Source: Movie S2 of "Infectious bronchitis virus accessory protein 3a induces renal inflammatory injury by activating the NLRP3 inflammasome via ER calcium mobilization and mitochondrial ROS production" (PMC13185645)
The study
The authors ask how IBV, a chicken coronavirus, activates the NLRP3 inflammasome in kidney cells, and test the part played by viral proteins, ion movements and calcium stores. They use chicken embryonic kidney cells, infected chickens and transfected cell lines.

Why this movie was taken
It is a test of a calcium probe, with no virus or viral protein mentioned. BHK cells (BHK-21 line) were transfected with a plasmid for G-CEPIA1er (green), a calcium probe targeted to the endoplasmic reticulum (ER) and brighter when ER calcium is higher. They were imaged live by confocal microscopy, 24 h after transfection, with 1 µM thapsigargin, a blocker of the SERCA pump that loads calcium into the ER. The exact moment of addition relative to the first frame is not stated. Companion movies show untreated probe cells and cells with plain EGFP, with and without thapsigargin. Single panel, 100× oil objective; printed clock (h:min:s) from 0 to about 16 min 34 s. No scale bar is visible in the frames supplied.

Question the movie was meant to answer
Does the green probe signal change over time in cells given thapsigargin, and if so how, how fast and where?

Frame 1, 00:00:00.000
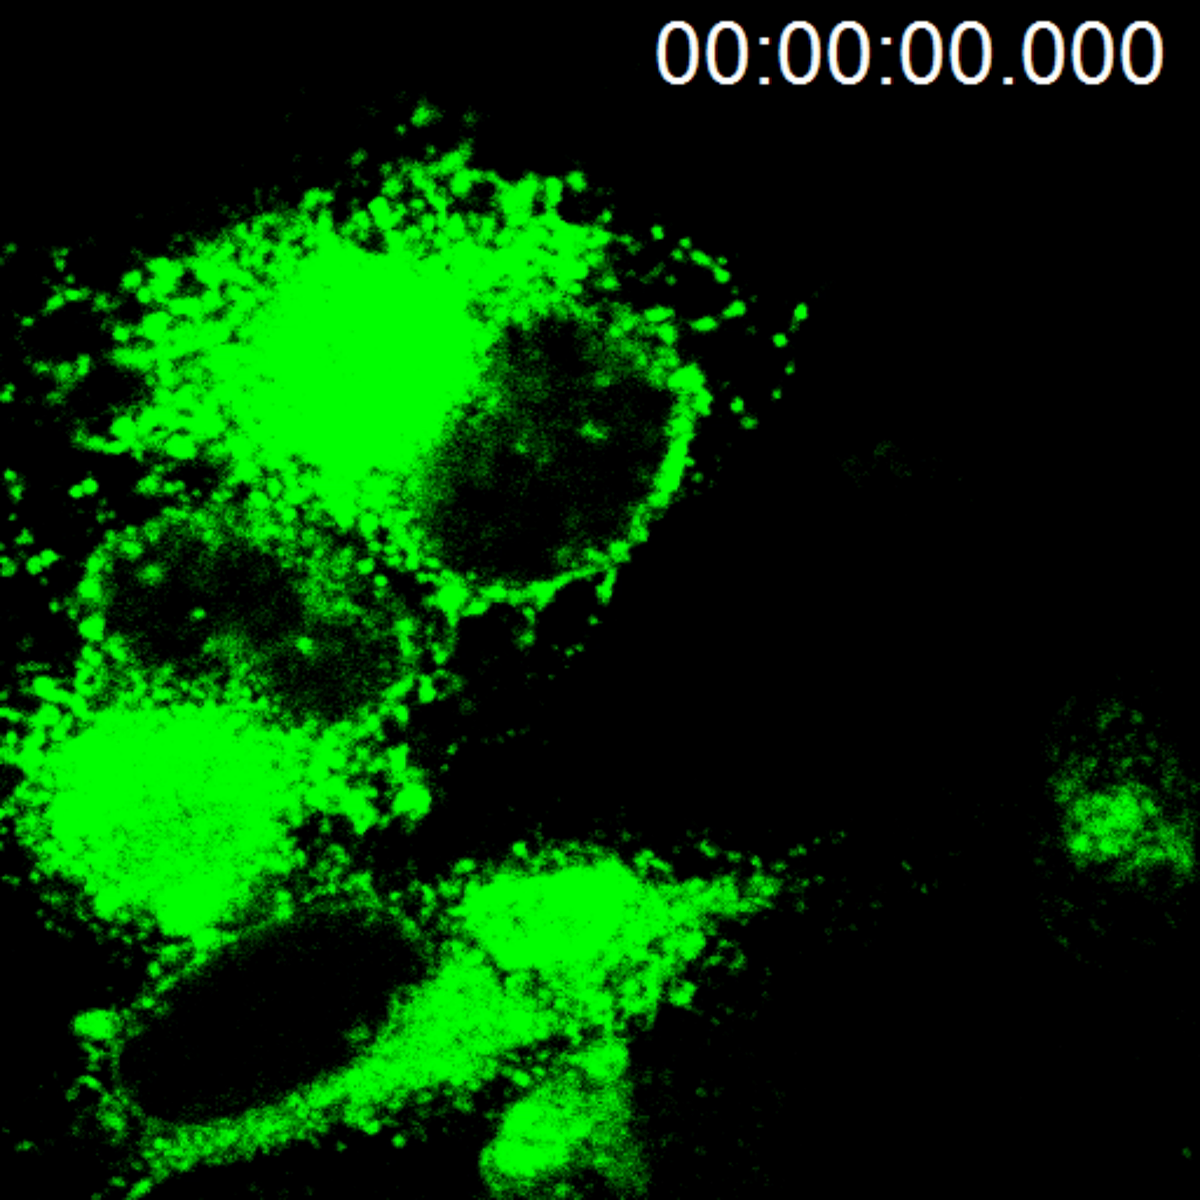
These BHK cells carry G-CEPIA1er inside the lumen of the ER, the cell's main calcium store. SERCA pumps there use ATP to move calcium in from the cytosol, against a steady passive leak outward, and the resting level is the balance between the two. Thapsigargin blocks the pump, so the leak should go unopposed and the store should drain, typically over minutes in other cells; the probe would then dim.

At clock zero, the ER still holds enough calcium to light the probe strongly. The signal outlines the nuclear envelope, which is continuous with the ER, leaves the nuclei largely dark, and is densest in the ER packed beside each nucleus, as expected for a lumenal probe. The outer ER appears as beads and short pieces rather than a fine net. That may reflect probe overexpression, ER already fragmenting, or simply the optical section, and one frame cannot decide.

Cells differ widely in brightness, but the probe reports by intensity alone, so this may be plasmid expression rather than calcium content. The perinuclear ER is saturated, so early loss there could be hidden; the thinner ER and nuclear rims should reveal it first. Because the time of drug addition is unknown, this may not be a true resting state.

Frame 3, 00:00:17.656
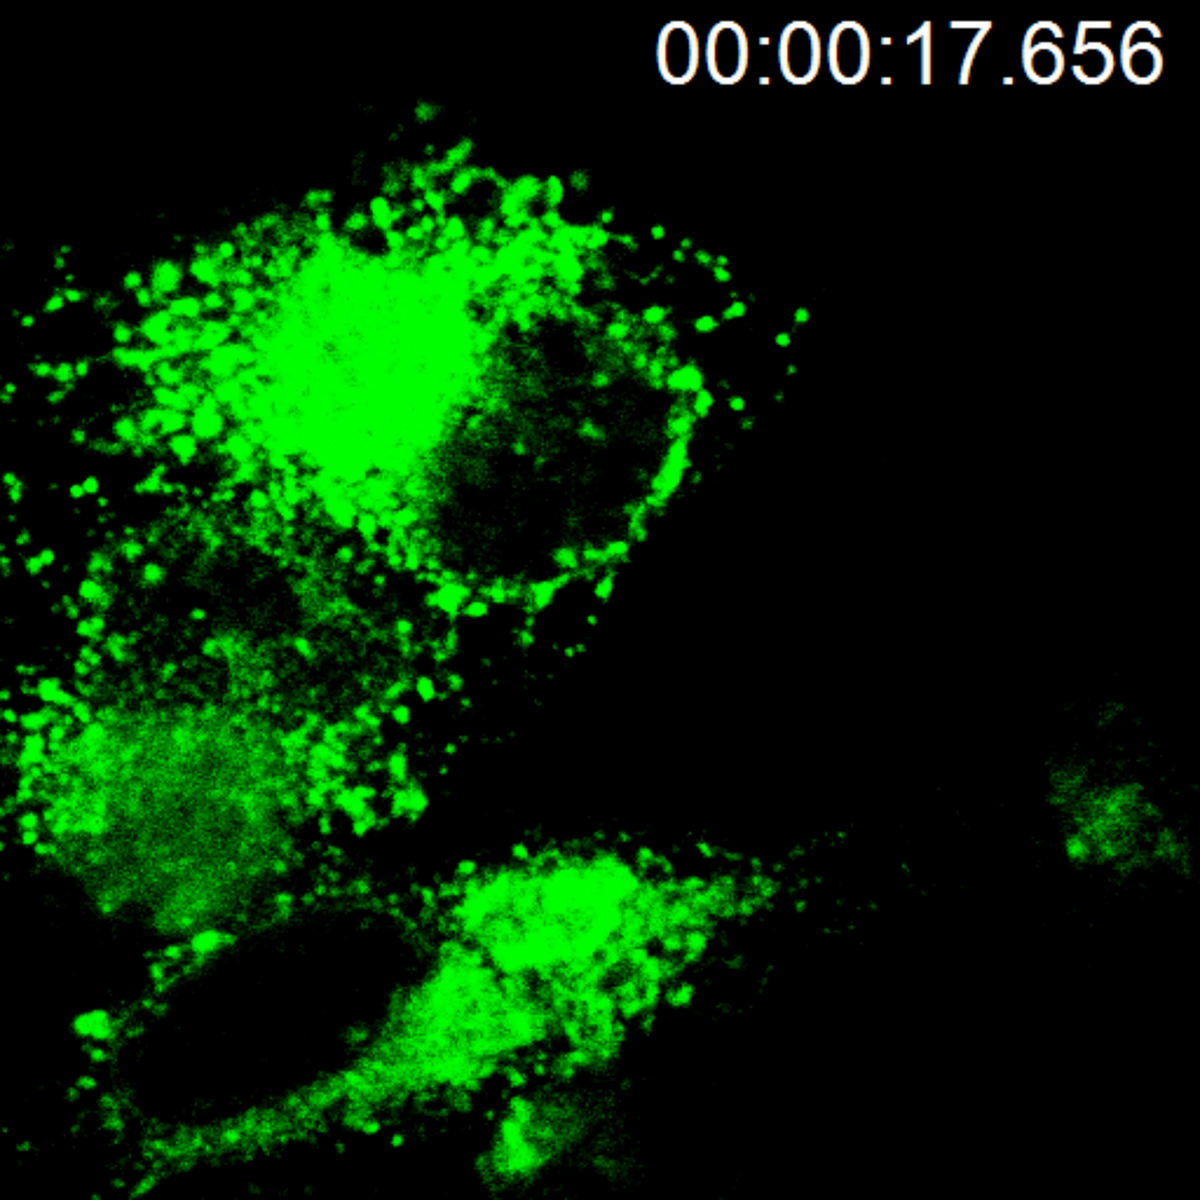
The ER is losing probe signal within seconds, as expected if its stored calcium is leaking out with SERCA blocked, though this is faster than the minutes I suggested. The middle cell's dense perinuclear ER falls from saturated to dim and grainy, already partway down at 8 s, while its nuclear rim nearly vanishes. The faint lone cell and the lowest cell also dim, but the top cell's core remains saturated, so its loss may be hidden.

The loss is uneven inside cells: the middle cell's peripheral beads stay bright while the ER between them fades, and the top cell's nuclear rim looks more broken. Contrary to my first note, thin ER did not always reveal loss first. Beads cut off from the main lumen could keep their own calcium, or simply hold more probe, so fragmentation is possible but unproven. Photobleaching could also cause rapid early dimming; the untreated and EGFP movies must separate it from calcium loss.

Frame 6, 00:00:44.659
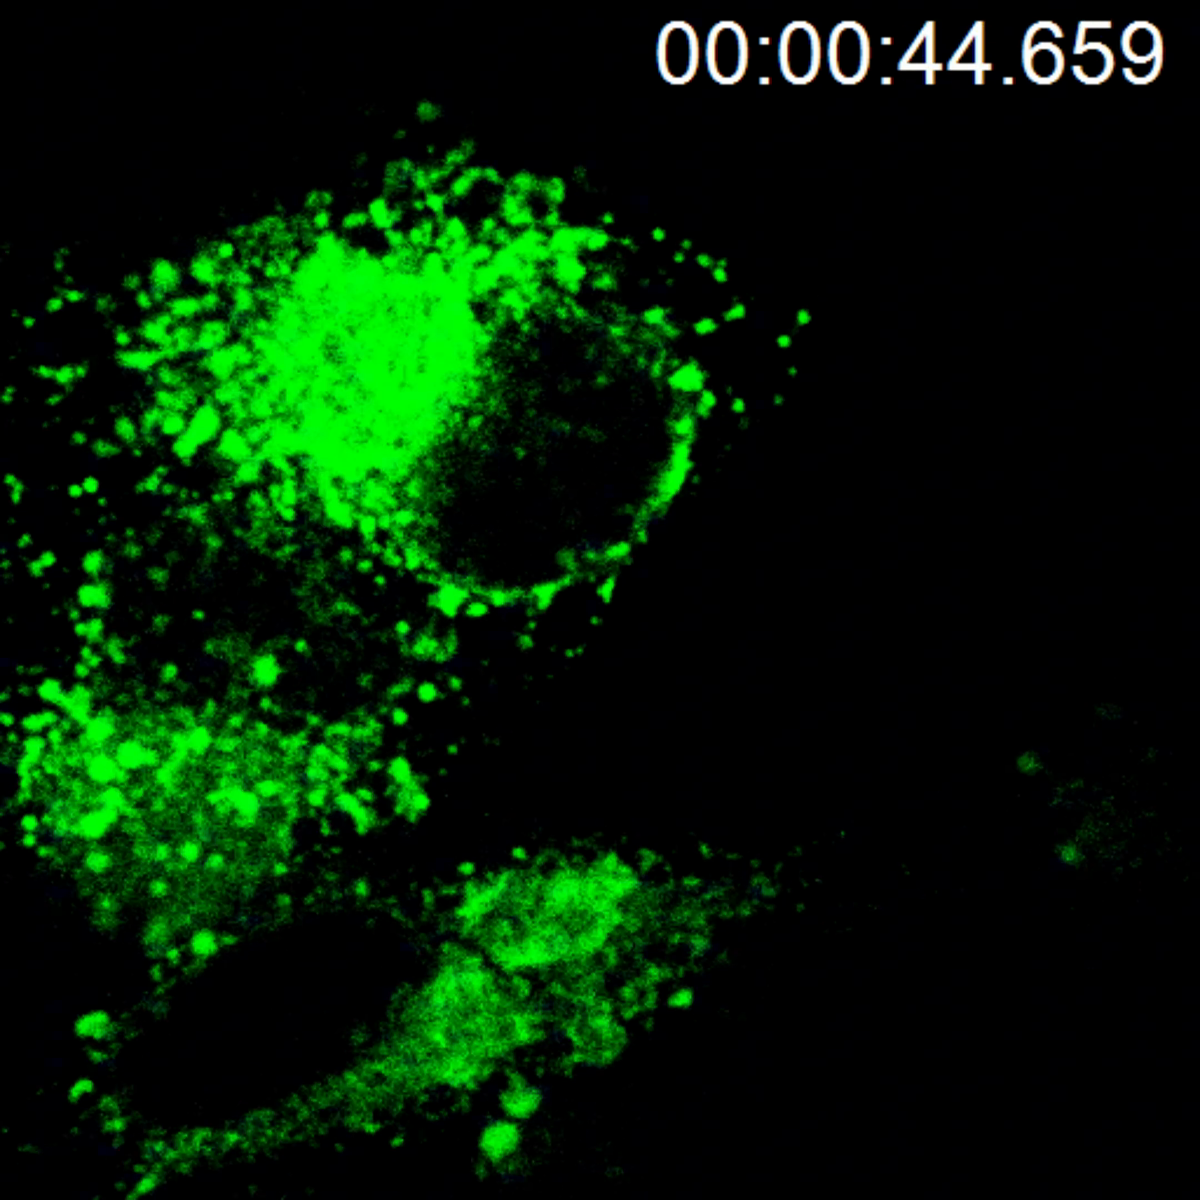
The ER stores keep draining, but on different schedules in different cells, and in the middle cell the loss has already paused. The lowest cell's perinuclear ER falls steadily to about half its starting signal and its thin outer ER fades, while the lone cell is almost dark. The top cell's core still looks solid, but only about a third of it remains saturated, so it is losing signal too, and its outer ER thins. In the middle cell, perinuclear signal bottoms out near 26 s, then recovers by about a quarter by 45 s. Bleaching cannot raise signal, so this asynchrony hints at cell-specific behaviour, although saturation and focus blur the comparison.

The ER also appears to be changing shape. Round bright bodies emerge in the middle cell's dim ER from about 26 s and are clear by 35 s, accounting for much of its recovery, while a diffuse patch beneath the lowest cell gives way to two round bodies. Bleaching cannot make new bright bodies. ER tubules may be rounding into vesicles that concentrate the probe, as raised cytosolic calcium can cause in neurons (PMC2668765), which strengthens the fragmentation idea. Vesicles moving into focus or retaining calcium remain possible.

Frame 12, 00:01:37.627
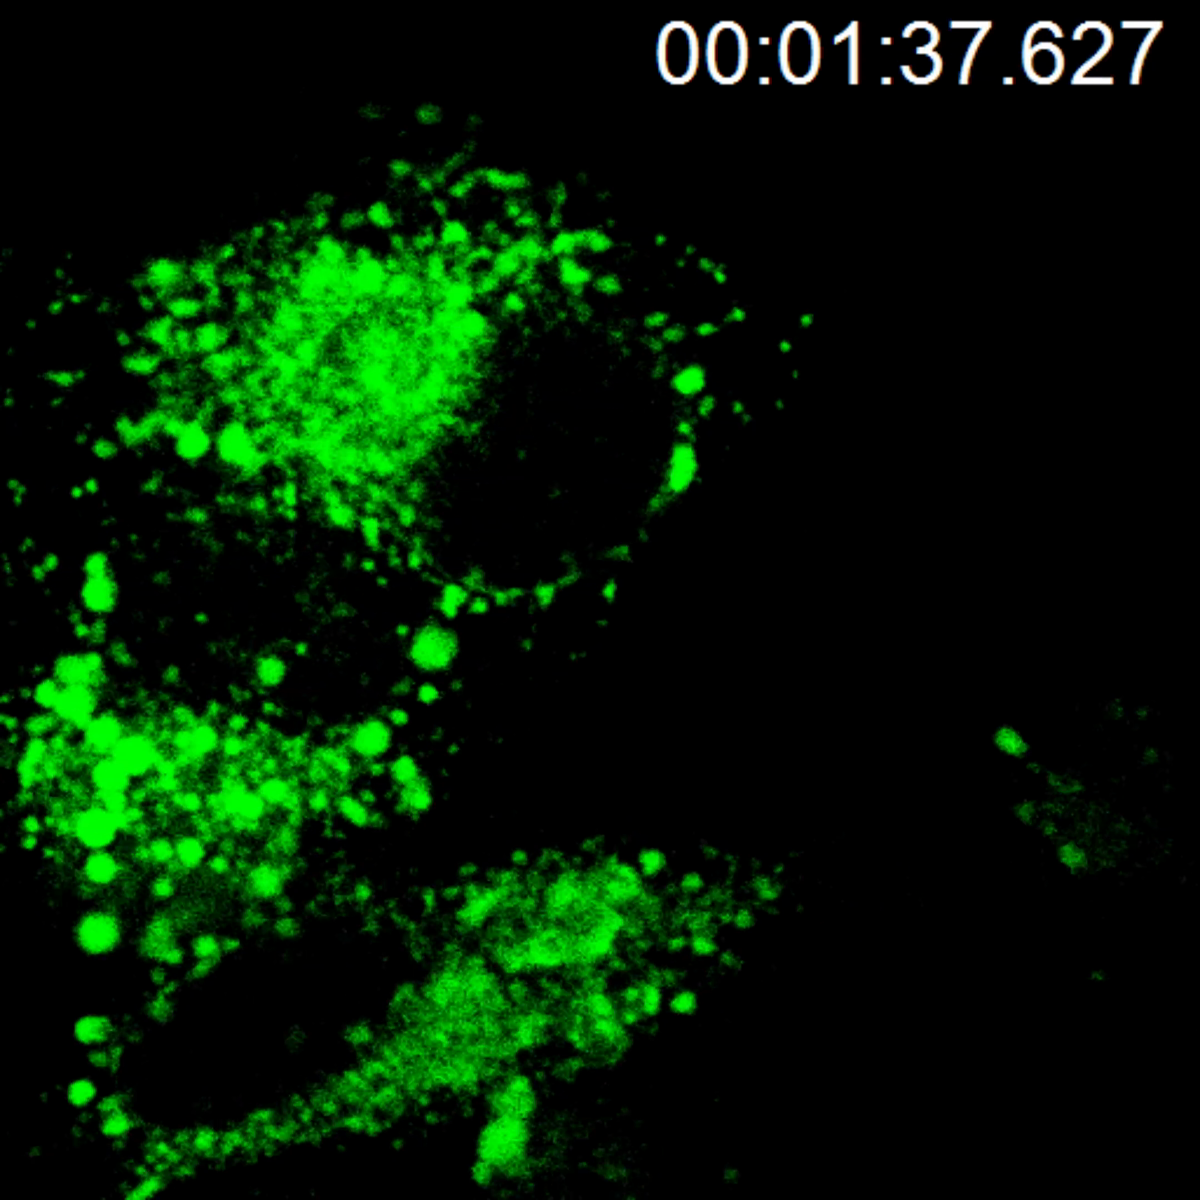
The top cell's store is still losing signal: its perinuclear ER, already partly below saturation at 45 s, thins steadily from its edges inward and is grainy by 1 min 38 s. Its haze over the nucleus fades, and its nuclear rim breaks into separate beads. Saturation had hidden how far this cell had fallen, so its apparent delay is weak evidence for a different drainage schedule.

The other cells partly regain signal. The middle cell's perinuclear ER gains about another 15% to 1 min 29 s. The lowest cell stops dimming near 1 min, then rises by about a quarter and turns more beaded, and the structure beneath it brightens by about two thirds. The lone cell brightens abruptly in the last frame. Simple drainage or bleaching predicts none of these gains. A focus shift could lift several cells together, though their different onsets fit it imperfectly; probe gathering into vesicles or regained lumenal calcium could also contribute.

Meanwhile, round ER bodies grow. A sphere appears between 45 s and 1 min 2 s in a nearly dark spot at the middle cell's edge, by budding or by entering focus. A faint patch toward the top cell becomes a bright sphere by about 1 min 10 s, neighbouring beads seem to join, and the two bodies beneath the lowest cell become one elongated structure. This fits ER vesicles swelling and fusing, although overlap could look similar.

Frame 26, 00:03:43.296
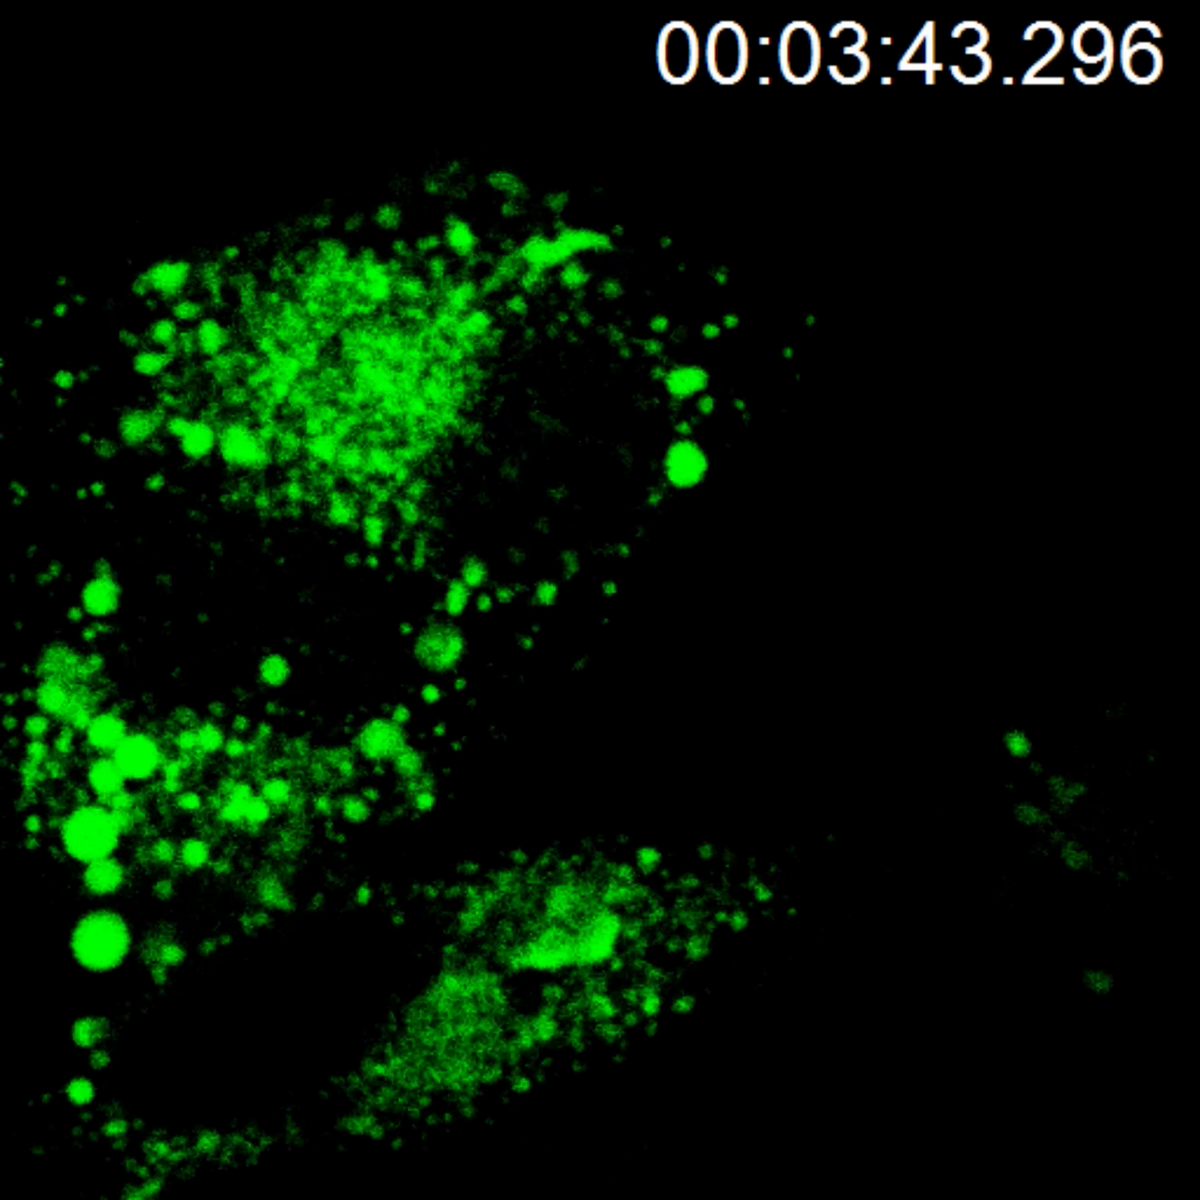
The ER has passed from rapid loss into a slow decline while its membranes keep remodelling. Over two minutes the top cell's perinuclear ER becomes only grainier and its outer ER sparser, and the middle cell's diffuse ER thins gradually. A falling calcium gradient would slow the leak in this way, though bleaching can also slow as signal runs down.

The large spheres at the middle cell's edge enlarge and stay saturated. The isolated one widens by a third to two fifths, more than doubling its volume if truly spherical, with no visible merger, so swelling explains this growth at least as well as fusion. Elsewhere ER pieces do seem to join: on the top cell's outer flank, two neighbouring pieces close the dark gap between them from about 2 min 50 s and become one elongated, saturated body by 3 min 26 s. On that cell's nuclear rim, an elongated body rounds into a sphere, and a bright bar persists within the lowest cell's perinuclear ER.

Other bodies fade: the sphere between the top and middle cells dims at similar size, and the structure beneath the lowest cell disappears by about 3 min 25 s. Separate vesicles may differ in calcium or probe content, but focus drift could contribute, as specks appear over the top nucleus while its rim fades.

The lone cell dims again, so its brightening was not lasting store refilling.

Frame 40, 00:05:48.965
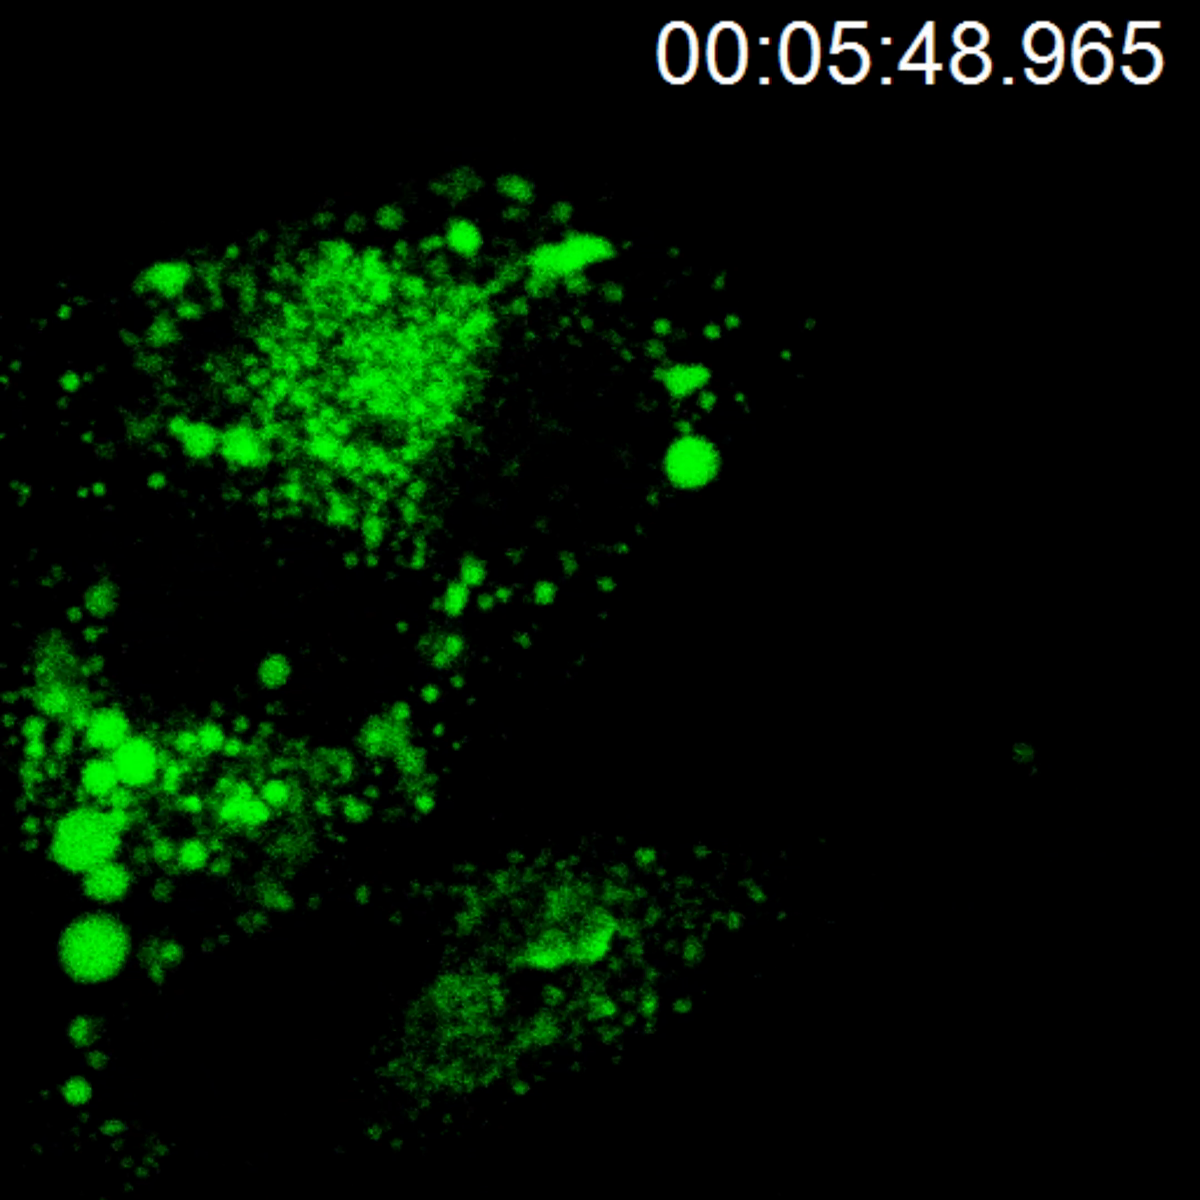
The ER vesicles keep swelling, more slowly, while the remaining ER declines unevenly. The middle cell's isolated sphere and its large upper neighbour each widen by only about an eighth, and the sphere on the top cell's nuclear rim by a fifth to a quarter, corresponding to volume gains of roughly 40% and 80% if they are spherical. No mergers are visible, so water uptake looks likelier than fusion for these three. As the isolated sphere grows, its saturated interior turns slightly grainy, perhaps because a fixed amount of probe is being diluted, although falling lumenal calcium would look the same.

Not every vesicle swells. The small sphere by the middle cell's nucleus dims at constant size, while the one between the top and middle cells shrinks to a remnant. The top cell's perinuclear core loses only about a tenth of its signal, but vesicles along its outer flank fade.

The lowest cell loses about two fifths of its signal in a gradual decline, and the lone cell nearly disappears by about 5 min. With no sharp step shared by both, continued store loss, bleaching and slow focus drift are all possible. Dim cells are the hardest to judge, because a small further loss takes them below detection.

